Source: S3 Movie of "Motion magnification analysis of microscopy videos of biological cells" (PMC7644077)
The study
The authors build a video analysis tool, based on Eulerian video magnification, to detect and amplify very small movements of cells and their surroundings in microscope time-lapses, and try it on several cell types and substrates.

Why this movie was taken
It is the original, unamplified recording for the micropillar demonstration. Live MDA-MB-231 cells (human breast adenocarcinoma, epithelial) were detached, resuspended and plated on an array of flexible micropillars, each 2 µm in diameter, a platform used to study how cells interact mechanically with their substrate. Single bright-field panel, grey scale, no fluorescent marker; the repeated round units are the pillars. Filmed at 37°C with a 63x oil objective and light above 600 nm, one image every 10 s, played back about 200 times faster than real time. The file holds repeated frames (about 339 distinct of 1016). No clock or scale bar is visible in the two frames checked; pillar diameter can serve as a scale. No drug treatment is stated.

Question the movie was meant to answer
Do the pillars and the cells on them move over time, and if so, where and with what pattern?

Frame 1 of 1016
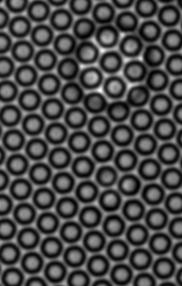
A detached MDA-MB-231 cell appears to be sitting on the pillar array, still rounded and barely spread. Without a label, the cell shows only through the way it refracts light: a bright patch about four pillars across, ringed by darkened pillars, as expected of a dome-shaped body acting as a lens above the pillar tops. The ring is compact, with no obvious lamellipodium or long protrusion reaching outward. Farther along the array, two or three neighbouring pillars are subtly shaded, perhaps by a thin cell process, a fragment or a second, weakly attached cell; one frame cannot decide.

In other work, plated cells bind adsorbed matrix proteins through integrins, which recruit talin and vinculin and couple to actin. Actin polymerisation pushes the edge outward while myosin II pulls on the adhesions. Each 2 µm pillar is an elastic post, so a pulling cell bends its tip, usually inward, by an amount that reports the force.

The movie asks whether such bending occurs, and where. Here the lattice is nearly regular even under the cell, so any traction is probably small, although the cell's own refraction could mimic slight shifts. Distant, cell-free pillars provide the reference for drift.

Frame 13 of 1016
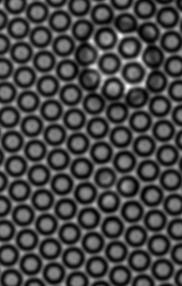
The still-rounded cell shifts across the pillar tops, away from the shaded trio, by roughly half a pillar spacing, about 1 µm in 2 min at one image every 10 s. On its trailing side, two pillars that lay under the bright interior darken progressively as the cell's refracting margin moves onto them, while the pillars just outside recover normal contrast. On the opposite side, a pillar beyond the old margin darkens. Loss on one side with gain on the other suggests displacement of the whole body more than symmetric spreading.

The body is probably rocking or rolling on weak attachments, or being shifted by uneven cortical actomyosin tension; this contrast cannot separate these, and no lamellipodium is evident. The distant shaded pillars barely change, which argues against a general focus or illumination effect.

Cell-free and cell-bearing pillars share a displacement of about 0.2 µm of the whole array, so this is drift, and no clear traction-driven bending stands out from it.

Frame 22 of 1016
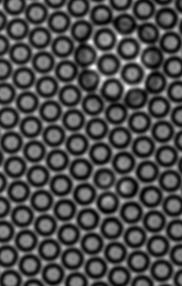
The cell slows but keeps creeping away from the trio. Over about 90 s its shading shifts by only a few tenths of a micrometre, against roughly 1 µm in the previous two minutes. The same pillars still mark most of its refracting margin, but one dark pillar on the flank loses about half its shading as the interior reaches it, a gap on the leading side brightens, and a pillar just beyond that edge begins to dim. On the trailing side one former interior pillar darkens further.

A burst followed by slow creep fits a rounded body that rocked or rolled and is now settling, perhaps held by a few new integrin contacts or simply pushed less by uneven cortical tension. Slow crawling cannot be excluded, since the margin still advances a little; with gain on one side matched by loss on the other, spreading has not clearly begun.

The whole array, including distant cell-free pillars, slips together by roughly 0.1 µm. This is drift again, and no pillar under the cell visibly bends relative to its neighbours.

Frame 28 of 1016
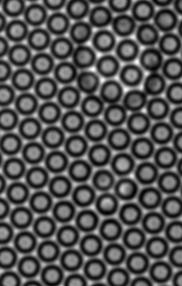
The cell keeps edging away from the trio, its margin creeping outward on that side over about 60 s. There, two margin pillars that were dark regain brightness as the bright interior reaches them, while pillars just beyond dim slightly. On the opposite side, one pillar under the interior dims a little and a margin pillar lightens, so a slight shift of the whole body explains most of this better than even spreading. The margin also looks softer, which could mean that the dome is flattening slightly, but a small focus change would do the same.

Weak, uneven cortical tension or early adhesion on the advancing side could drive this slow motion; neither is visible, and no lamellipodium appears. The distant shaded pillars keep their pattern, so whatever lies there is stationary.

Pillars with and without the cell drift together by 0.1–0.2 µm, and none under the cell clearly bends relative to its neighbours.

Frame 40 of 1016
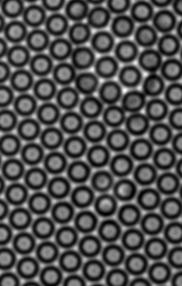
The cell now seems to be flattening slightly over about 2 min, the first hint of early spreading rather than another shift of the whole body. The gaps between pillars under its interior lose part of their brilliance, as expected if a lower dome focuses light less strongly. Its margin softens and widens on more than one side: several formerly dark margin pillars regain brightness, while pillars just outside, including one on the side nearest the distant shaded trio and another on the opposite side, dim. The trio keeps its pattern, but the centres of cell-free pillars are darkening slowly across the whole array, so a gradual focus change contributes to the softening and flattening is not proven.

Probably, cortical tension is relaxing or new integrin contacts are drawing the membrane down, but no adhesions or lamellipodium can be seen. One margin pillar looks oval, most likely from refraction at the cell edge. The array drifts together by about 0.2 µm, with no convincing inward bending.

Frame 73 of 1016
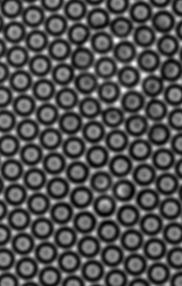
The cell reverses and shifts its body toward the shaded trio. For roughly the first 3 min of this 5.5 min interval it barely moves, and shading at the end away from the trio even deepens on an outer pillar. Then, within about 2 min, the leading margin advances by one pillar row, about 2.5 µm: the old dark margin pillars have brightened under the interior, and pillars one row farther out, ahead and to the side, darken. At the opposite end the shading passes from the outer pillars to their neighbour nearer the cell centre, so the rear withdraws at almost the same time. This coupling means the previous note's early spreading can be at most part of the story.

Rolling could still explain this, but so could new integrin contacts at the front with actomyosin drawing the rear in; no lamellipodium or adhesions are visible.

The oval pillar rounds up once the margin passes while a newly reached one looks compressed, which favours refraction over bending. The trio is unchanged, and the array drifts together by about 0.1 µm.

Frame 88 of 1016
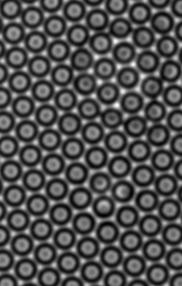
The cell keeps edging toward the shaded trio, but this is a smaller step than the last, and most of it is done in the first half of this 2.5 min interval. Its bright interior moves forward: a gap between pillars just behind the leading margin becomes brilliant, while gaps at the rear fade. Ahead, the margin mostly stays on the row it had already reached. It deepens there as one neighbouring pillar darkens, and no further row is clearly covered. On one flank a margin pillar regains brightness, so that side is probably shifting too.

An interior that catches up with a nearly stationary front would fit cortical actomyosin tension or flow moving the bulk of the body toward an edge held by new contacts. A rounded body rocking forward would look much the same. The renewed brilliance shows the dome still focuses light strongly, which weakens the earlier suggestion of flattening.

The trio does not change. The array drifts together by about 0.1 µm, and no pillar under the cell bends convincingly beyond that shared motion.

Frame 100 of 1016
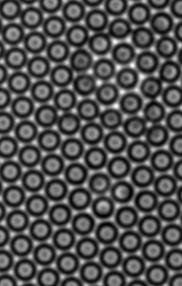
Over about 2 min the cell body nearly stops again, but something small may now lie beyond its flank, between the leading side and the retreating rear. Two neighbouring pillars, one to two rows outside the old margin there, take on a mottled dimness, strongest on the faces they turn toward each other. One was already faintly shaded at the start; the second follows, and both persist. On the same flank, a margin pillar darkens slightly and the gap just inside it brightens, so the refracting edge probably steepens or shifts a little that way.

An actin-driven protrusion, such as a thin lamella or bleb probing the pillar tops, would explain shading that spreads from pillar to pillar while the body stays put. No continuous outline links it to the cell, however, so a separate cell fragment or floating material remains possible.

The margin nearest the trio gains no new row, and the trio is unchanged. The array drifts by about 0.1 µm, with no convincing pillar bending beyond it.

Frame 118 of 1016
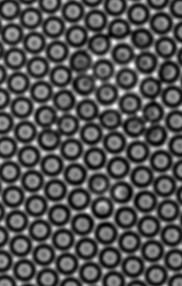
The cell resumes its slow displacement, and the object beyond its flank turns out to be mobile. Over about 3 min, the rear draws in on one side: an outer pillar brightens while its neighbour nearer the cell centre darkens. At the leading margin the front corner deepens: a pillar there darkens, but no new row is clearly covered. On the flank away from the mobile object, shading moves out by one pillar, so the cell is probably reshaping as well as shifting. Uneven cortical tension or rocking still fits.

The mottled shading first lies between two pillars; one of them clears for about a minute, and then, within roughly 1 min, a third pillar farther from the cell darkens. At the end the object sits over the gap enclosed by all three: each is shaded on the face turned toward it, and the gap holds a bright spot, like a miniature lens. A compact body that shifts by about half a pillar spacing fits this better than an extending sheet, so a small loose fragment or vesicle is likelier than my earlier lamella, though a thin, unseen tether remains possible.

The trio is unchanged. Shared drift is about 0.1 µm, but the darkened front-corner pillar now also appears about 0.15 µm closer to the cell than when clear. Traction would do this, and so could refraction at the margin.

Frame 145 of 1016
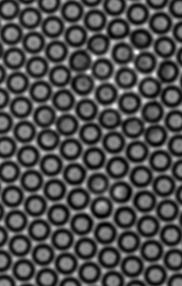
Over about 4.5 min the cell stops advancing toward the trio, and its leading side relaxes or flattens while its rear stays refractile. Shading at the front corner begins to fade within the first 1.5 min, and the mottled, oval pillars there become rounder and more even, although no new row is covered. At the rear, on the flank away from the mobile object, a margin pillar darkens and a compact bright spot later sharpens beside it. The dome has therefore probably tilted or shifted its thickest part back, perhaps by redistributing cortical tension. Pillar centres lose their dark dots across the whole array midway, within about a minute, so a focus change contributes to the later softening, but not to the earlier fading at the front.

The mobile object stays over the same gap, its bright spot persisting and the three surrounding pillars shaded on the faces turned to it. A tethered bleb or a lightly stuck fragment would both look like this.

The trio is unchanged. Shared drift is about 0.1 µm. The front-corner pillar returns part of the way from its inward position as its shading lightens, while the darkening rear pillar shifts inward by about 0.1 µm. Movement that follows the shading so closely suits either changing traction or refraction at the edge.

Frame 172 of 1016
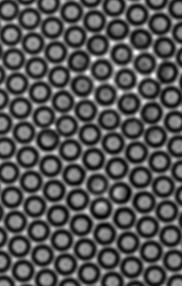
The cell has begun to reverse, drawing its leading edge away from the trio over about 4.5 min. On one side of that edge, a dark outer pillar regains brightness while its neighbour nearer the cell centre darkens. At the rear, a pillar on the far side dims steadily as the refracting margin reaches it. Strongly darkened flank pillars lighten gradually, so the outline is also being reshaped.

A return after the earlier advance fits a weakly held, rounded body that rocks or shifts as cortical tension changes, better than persistent crawling with firm contacts at the front. Contraction of a weakly adherent edge could do the same.

The mobile object stays beside the cell. Its shading concentrates on the outer pillar, especially the half facing the inner one, which partly clears. This looks like jiggling in place, and a tether remains unproven.

The trio is unchanged. The array drifts by about 0.1 µm, with no clear pillar bending beyond it.

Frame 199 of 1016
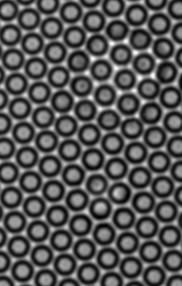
The cell continues its retreat from the trio, and the object beside it leaves its pillar. Over about 4.5 min the front-corner pillars on the trio side return to almost normal contrast. At the opposite end, pillars become more strongly shaded, one with a bright-to-dark gradient typical of a refracting edge, and the gaps just inside that end turn brighter. The bright interior has therefore moved with the margin, which makes this displacement of the body rather than spreading. Together with the previous interval, the cell has given back about 1 µm, undoing much of its earlier advance. Such a reversal suits a body rocking on weak contacts or one pulled by shifting cortical actomyosin tension; no lamellipodium is visible.

The object's shading weakens after about a minute and is essentially gone by 3 min, so it was never firmly anchored there. A pillar closer to the cell dims only slightly at the end: the object may have returned to the cell, like a retracting bleb, but a fragment drifting out of focus fits equally well.

The trio is unchanged. Shared drift is under 0.1 µm, with no clear pillar bending beyond it.

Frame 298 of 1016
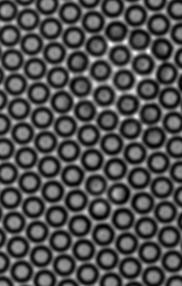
Over about 16 min the cell reshapes its edges repeatedly but travels little, creeping back toward the trio by a few tenths of a micrometre at most, so its retreat has ended. On the side facing the trio, one pillar just beyond the margin dims after roughly 5 min, recovers, and dims again in the last 2–3 min. On a neighbouring flank, an outer pillar clears for about 8 min before its shading returns with a bright-to-dark gradient. At the rear, the deepest shading passes from one pillar to its neighbour along the edge, suggesting that the steepest part of the dome slides sideways.

An edge that reaches out and withdraws over several minutes fits fluctuating cortical actomyosin tension, known in rounded cells, better than single blebs, which in other cells come and go in about a minute or two. Passive rocking remains possible, and no individual bleb is resolved.

The mobile object does not clearly reappear. The trio and distant pillars hold their pattern, so focus is not driving these changes. Shared drift is about 0.1 µm, without convincing bending.

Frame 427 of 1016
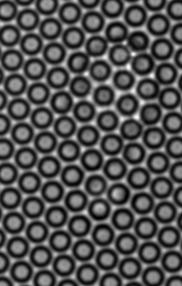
The cell lets go of its rear and begins to move toward the trio again, with a smaller shaded footprint at the end of about 21 min. For roughly 7 min its outline holds. Then an outer pillar on its right flank clears within about a minute, and at the corner nearest the trio the shading moves inward by one pillar. Late on, within about 3 min, a deeply shaded rear pillar regains normal brightness, the brilliant gaps inside that edge fade, and the bright interior jumps about 1 µm toward the trio. Meanwhile pillars ahead of the old front dim slightly, so the body is displaced as well as drawn in. Actomyosin tension overcoming weak rear contacts could do this; tilting or partial detachment would look similar.

Well away from the cell, isolated pillars briefly take on mottled shading or a bright-to-dark gradient, several at once late on. Small drifting fragments or vesicles probably cause this, which makes the earlier mobile object likelier to be loose, and some single-pillar "edge fluctuations" less certain.

The trio stays put. Before its release, the rear pillar's outline creeps about 0.1 µm toward the cell, then starts back as its shading clears. A pillar bent by traction and let go would do this, but so could refraction at the margin.

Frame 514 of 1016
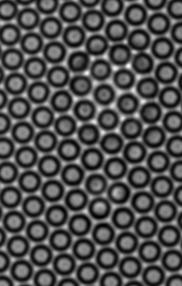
The cell shifts farther toward the trio, and this time the front extends before the rear corner lets go. For roughly the first 10 min of this 14.5 min interval the rear corner stays put. Pillars at and beyond the leading margin darken while that rear pillar is still deeply shaded, so the cell is briefly longer. Within about 2 min the rear then withdraws by one pillar: the outer one clears and its inner neighbour darkens. By the end, a formerly dark front pillar has brightened under the interior, and the next row marks the margin.

A front that extends before a delayed, quick rear release suggests weak rear attachment overcome by actomyosin tension, and fits simple rolling less well. Fine mottling between the rear pillars before release could be a stretched membrane strand or a trapped fragment.

The rear pillar itself appears to move. Its outline creeps inward to about 0.15 µm from where it finally rests, and returns over about 3 min as the rear withdraws, while cell-free pillars hold to within a few nanometres of one another. Pulling followed by recoil would produce this, though the cell edge could refract the pillar's image in the same sequence. The trio is unchanged, and the array drifts together by about 0.1 µm.

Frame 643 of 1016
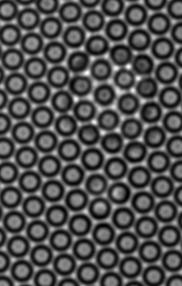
The cell stops advancing toward the trio and reshapes over about 21 min, holding its new front while its rear and right margins deepen. On the left flank, a pillar just beyond the old margin takes on a bright-to-dark gradient after about 7 min and keeps it. The right rear and right flank pillars darken early and stay dark, and in the last 5 min or so another rear pillar follows. A pillar beyond the front's right corner also darkens for several minutes, then largely recovers. Opposite sides gain shading, so displacement alone does not explain it; relaxing cortical tension or new contacts could, but no lasting growth of the footprint is clear. The gaps just inside the margin stay brilliant, so the cell is still domed, and no lamellipodium is visible.

Beyond the right flank, one pillar between cell and trio dims within about 5 min, stays shaded with interruptions for about 15 min, then clears. Other isolated pillars dim more briefly. Lightly stuck fragments probably account for these, although an unseen protrusion remains possible.

The trio is unchanged and drift is below 0.1 µm. As the front-corner pillar darkens, its outline shifts about 0.1 µm toward the cell and returns when it clears, so brief traction or edge refraction is again possible.

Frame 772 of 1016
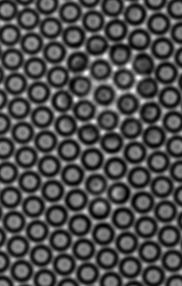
The cell holds its place for about 21 min, with its body nearly parked while stretches of its margin reach out and withdraw. The interior gaps stay brilliant, and those toward the rear grow brighter while one front margin pillar lightens, so the thick part of the dome has probably slid slightly away from the trio. The pillar beyond the front's right corner regains normal contrast within about 7 min, so that part of the reshaping in my last note was temporary. Just above it, a flank pillar darkens midway, clears and dims again; rear pillars also darken and recover. The left-flank pillar keeps its bright-to-dark gradient, although its overall brightness fluctuates.

Local fluctuations around a stable footprint probably reflect changing cortical actomyosin tension, with a few contacts perhaps limiting rolling, though passing fragments could shade single pillars.

The trio has kept its pattern for a little over two hours, so a pillar defect or stuck debris is now likelier there than a second living cell. Drift stays below 0.1 µm, without convincing bending.

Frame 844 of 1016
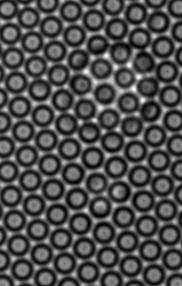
The cell stays parked over about 12 min, but its refracting margin redistributes from one flank to the other. At the left rear corner, a deeply shaded pillar lightens gradually from about 2 min on, and a front margin pillar clears early. On the right flank near the front corner, a pillar darkens by mid-interval and stays dark, with a gap beside it turning brilliant. The dome has probably tilted, or its thickest part has shifted slightly rightward, as cortical actomyosin tension redistributes; passive rocking would look similar. The left-flank pillar keeps its gradient, but more weakly by the end.

Beyond the right rear corner, one pillar stays shaded for about 6 min, most deeply just before it recovers within a minute, while another outside the left flank dims only at the end. Loose fragments are likelier than protrusions, as neither connects visibly to the cell.

The trio is unchanged. All pillars drift together by about 0.1 µm, with no convincing traction bending.

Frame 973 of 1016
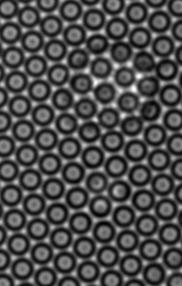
The cell stays parked over about 21 min, but its right rear reshapes while its front probably thins a little. At the rear, a margin pillar darkens sharply about 7–10 min in and recovers only partly, and the gap beside it loses its brilliance. Its outer neighbour clears at the same time and is shaded again by the end, so the rear edge draws in by about one pillar for several minutes and then reaches back. Around 8 min, a pillar one row farther out on the right rear flank darkens and keeps a gradient. The gaps near the leading margin fade, while those close to the right flank stay brilliant. The dome's thick part has therefore probably slid right and rearward, extending the rightward tilt in my last note. Shifting cortical tension or rocking on few contacts could explain this.

A fragment is an alternative for the outer flank pillar: about 3 min in, a pillar farther out darkens with a tiny bright spot in a nearby gap, then clears before the inner one darkens. A front pillar also dims late but recovers.

The trio is unchanged, and the array drifts together by about 0.1 µm, without convincing bending.

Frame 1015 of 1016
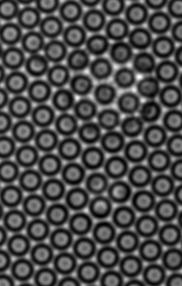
The cell ends the recording still rounded and parked, as its right rear edge relaxes and its thick part becomes less concentrated there. Over about 7 min, the outer pillar on the right rear flank regains normal contrast within the first 3–4 min. As it clears, a rear pillar nearly two spacings away darkens abruptly, then partly recovers. The brilliant gap near the left interior fades early, and one nearer the right flank fades more slowly. The dome has probably levelled slightly as cortical tension changes, so the rightward slide in my last note was partly transient; a moving fragment could still explain the rear shading.

A pillar beyond the front and another outside the left flank also dim late, without visible links to the cell. One right-flank pillar looks more oval, but its centre hardly shifts, favouring refraction. The trio is unchanged, and shared drift is about 0.1 µm. The unamplified movie therefore shows shifts of the cell, fluctuations at its margin, and local apparent pillar movements of up to about 0.15 µm where that margin passes; whether those are traction bending or refraction stays open.

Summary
A rounded MDA-MB-231 cell, about four pillars across, sits on elastic posts and shows only by refracting light. In other work, integrin contacts coupled to actomyosin bend such posts. The whole movie spans about 2.8 h at one image every 10 s. The cell stays domed, though less brilliant than at the start, without clear sustained spreading or a lamellipodium. It first shifted away from the shaded trio by about 1 µm within minutes (frames 1–28), stepped toward it by one pillar row by 12 minutes (frame 73), then gave back much of that between about 20 and 33 minutes (frames 118–199). Around 70 minutes one rear pillar was released (frames 410–430), and around 82 minutes a second (frames 488–496), as the front extended toward the trio. Afterwards the cell stayed parked, its thick part sliding or tilting. Net displacement was only about half to one pillar spacing, 1–2.5 µm. Changing cortical tension on few contacts probably drove this, though passive rocking could explain much of it. The unchanged trio is probably a defect or stuck debris.

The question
The movie answers this partly. The pillars do move, and most of the visible motion is shared: the array drifts about 1.5 µm at its furthest, mostly within the first half hour (frames 1–199), and it fits stage or sample settling, since cell-free pillars move too. Once that is removed, cell-free pillars hold to a few nanometres, whereas pillars under or beside the cell show slow, irregular apparent movements, mostly over several minutes and without a distinct rhythm. The largest are inward, 0.1–0.15 µm, at rear pillars before their release (frames 350–508) and at a front-corner pillar whenever the margin covers it (near frames 115, 345 and 610). All relax as the shading clears. This is the pattern of traction and recoil, but the cell edge refracts the pillar images at the same places and times, so bending is suggested and not proven. Amplification would enlarge both alike.

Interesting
1. The cell looks small, roughly 8–10 µm, and shows no clear sustained spreading in 2.8 h. It could be poorly adherent, damaged, or a large fragment, or its visible refracting zone may underestimate it. I am fairly confident that it did not spread steadily, but not of the cause. Membrane and nuclear dyes, a viability dye and comparison of matrix-coated with uncoated pillars would test this.

2. Before frame 488 the front extends while the rear corner stays for about 10 min, then the rear withdraws in under 2 min. The rear pillar creeps inward beforehand and returns afterwards. This could be weak rear adhesion yielding to myosin tension. My confidence is high for the sequence, moderate for a real pillar movement and low for the mechanism. Paxillin and myosin reporters, blebbistatin, and fluorescent pillar tips imaged apart from the cell's refraction would separate it from rolling and optics.

3. Small bodies shade the faces of neighbouring pillars, shift by a fraction of a spacing, linger for minutes and leave (frames 98–190 and later). They could be debris, shed vesicles or tethered blebs; loose bodies seem likelier. A membrane dye, faster imaging and cell-free control arrays would show their origin and any tether.

